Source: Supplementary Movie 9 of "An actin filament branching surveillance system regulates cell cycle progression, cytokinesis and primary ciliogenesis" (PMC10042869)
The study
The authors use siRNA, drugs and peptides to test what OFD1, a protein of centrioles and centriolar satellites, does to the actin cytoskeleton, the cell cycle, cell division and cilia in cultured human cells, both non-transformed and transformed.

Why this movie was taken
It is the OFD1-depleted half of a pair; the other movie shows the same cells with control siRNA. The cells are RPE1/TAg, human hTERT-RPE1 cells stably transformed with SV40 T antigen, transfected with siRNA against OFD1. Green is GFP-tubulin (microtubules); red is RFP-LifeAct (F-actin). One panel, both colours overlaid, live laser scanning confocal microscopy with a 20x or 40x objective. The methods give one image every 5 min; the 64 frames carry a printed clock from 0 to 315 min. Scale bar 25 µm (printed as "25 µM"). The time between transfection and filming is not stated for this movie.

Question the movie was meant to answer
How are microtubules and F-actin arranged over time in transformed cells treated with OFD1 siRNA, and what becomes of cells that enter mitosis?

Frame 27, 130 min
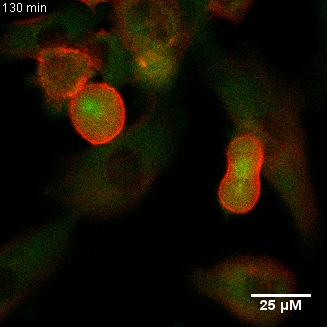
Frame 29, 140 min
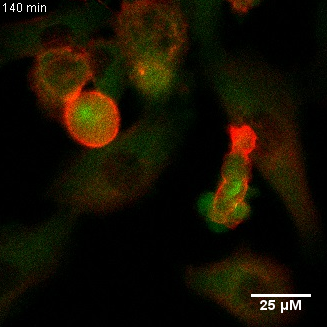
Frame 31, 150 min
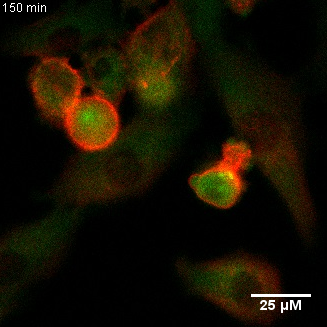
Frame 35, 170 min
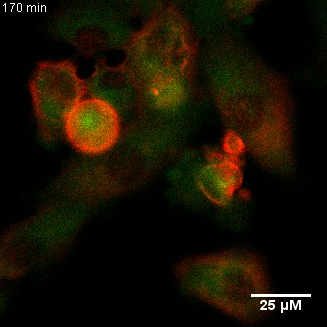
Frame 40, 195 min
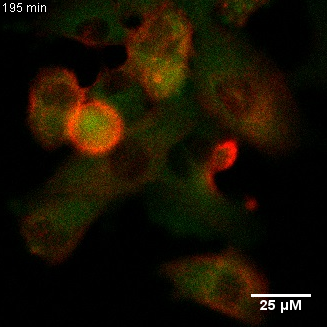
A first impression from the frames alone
A cell with only one visible tubulin focus ends with two probable nuclei. Seen: only one tubulin focus is resolved from 115 to about 225 min, the cell elongates with no two-pole stage, and by 285-315 min two tubulin-poor ovals about 10 µm wide lie side by side in one sheet. Known: slippage from a monopolar spindle often gives one large or lobed nucleus, although micronucleated outcomes occur. Inference: two similar ovals fit poorly with simple monopolar slippage. Either an end-on bipolar spindle made an unseen anaphase, or cortical squeezing sorted one chromosome mass into separate lobes that merged at 265-275 min. The second route would be an unusual way to become binucleate.

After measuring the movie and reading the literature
Binucleate cell fits known failed cytokinesis
One dividing cell lacking OFD1 seemed to have a single spindle pole, but a second spot of tubulin shows briefly beside the first, and its two probable nuclei fit the failed cell splitting that the paper already reports.

The question is whether a cell that never showed two spindle poles became binucleate by an unusual route. The deciding tests (DNA label, centrosome label, z-stack) cannot be run here, so what follows is one cell in one optical plane.

Its tubulin is not always a single focus. At 120 min a second focus stands at 8.0 noise SD, above anything in 15 late frames (maximum 5.2). At 125 and 130 min it is weaker (4.5 and 3.3 SD, within that null), but sits at nearly the same offset from the main focus, 4.2-4.5 µm away. From about 145 to 220 min only one dominant focus is found. The same finder shows both poles of the first mitotic cell in 13 of 13 frames, so the second cell does differ from its neighbour. Tilt of a bipolar spindle out of the plane would give this; so would collapse to one pole. The movie does not separate them, and the long single-focus phase counts against the tilt reading.

The cell then lengthens to about 33-35 µm at 230-235 min, forms two and then several lobes, rounds at 275 min and spreads. Two tubulin-poor ovals of about 95-115 and 93-110 µm² lie in it until the end, similar to other nuclei in the field and distinct from the neighbours'. They are probable nuclei.

Lobing and re-merging do not point to cortical sorting of chromosomes. The first cell, plainly bipolar, does the same and also ends with two ovals: 2 of 2 cells in this movie. In Movie 7 a two-lobed OFD1-depleted cell regresses and flattens, and Fig. 5d traces it and a second cell to paired Hoechst nuclei. In the controls, the one division in Movie 8 and at least three in Movie 6 separate.

The paper reports this outcome in words and plots it: failed cytokinesis with binucleation, no detectable spindle assembly defect, slippage very rare. Fig. 5f row 3 appears to be this movie's first cell, and row 2 another cell that becomes binucleate without a visible furrow. The second cell is not figured. PMC8065111 shows that unbalanced polar and equatorial actin makes HeLa cells fail in the same general way.

I conclude: the two ovals and the elongation are real; the single-pole premise is wrong at 120 min and probably to 130 min, and untestable afterwards. Failed cytokinesis with a tilted bipolar spindle is most likely (about 70%), collapse and slippage next (about 18%), cortical squeezing about 5%. No new biology is established.

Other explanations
(a) Early two foci, later collapse to one pole, then slippage with two or lobed nuclei: about 18%. For: one focus for over an hour. Against: two ovals of similar size; slippage is a sliver in Fig. 5h. The long mitosis does not discriminate: Fig. 5e means are about 150-220 min after OFD1 siRNA.
(b) Cortical squeezing sorted an unsegregated chromosome mass into two: about 5%. For: real lobing at 235-270 min. Against: the bipolar first cell lobes likewise, so lobing is not evidence of sorting. No test possible without DNA label.
(c) One oval is a vacuole, gap or neighbour's nucleus: about 4%. Against: followed about 30 min, neighbours' nuclei separate, nuclear size and tubulin exclusion.
(d) Other, including a third chromosome mass in the knob: about 3%.

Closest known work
PMC10042869 (opened): same cells, siRNA and outcome; differs only in not describing this cell or its pole geometry. It also cites a screen in which OFD1 knockdown gave mitotic delay and a binuclear/polylobed phenotype (screen not opened).
PMC8065111 (opened): in HeLa cells, unbalanced polar and equatorial actin gives abnormal blebbing, failed furrows and multinucleate cells; other perturbation.
PMC3672163 (abstract opening only): drug-induced monopolar cytokinesis; whether it yields binucleate cells was not read.
Left as new: nothing established; only the unresolved pole geometry of one cell.

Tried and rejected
Local-threshold nuclear segmentation merged gaps with nuclei and was replaced by half-depth outlines. Those outlines vary: one neighbour nucleus reads 96-148 µm² across frames, so size comparisons are coarse. Aligned averages of late frames found no second focus. The per-frame null test weakened the 125 and 130 min detections, leaving their constant position as the argument. My own tracking of the Movie 7 cell was lost after it flattened; the link to two nuclei rests on the authors' Fig. 5d arrowheads. Literature searches for squeezing of a monopolar mass into two nuclei found no direct match.

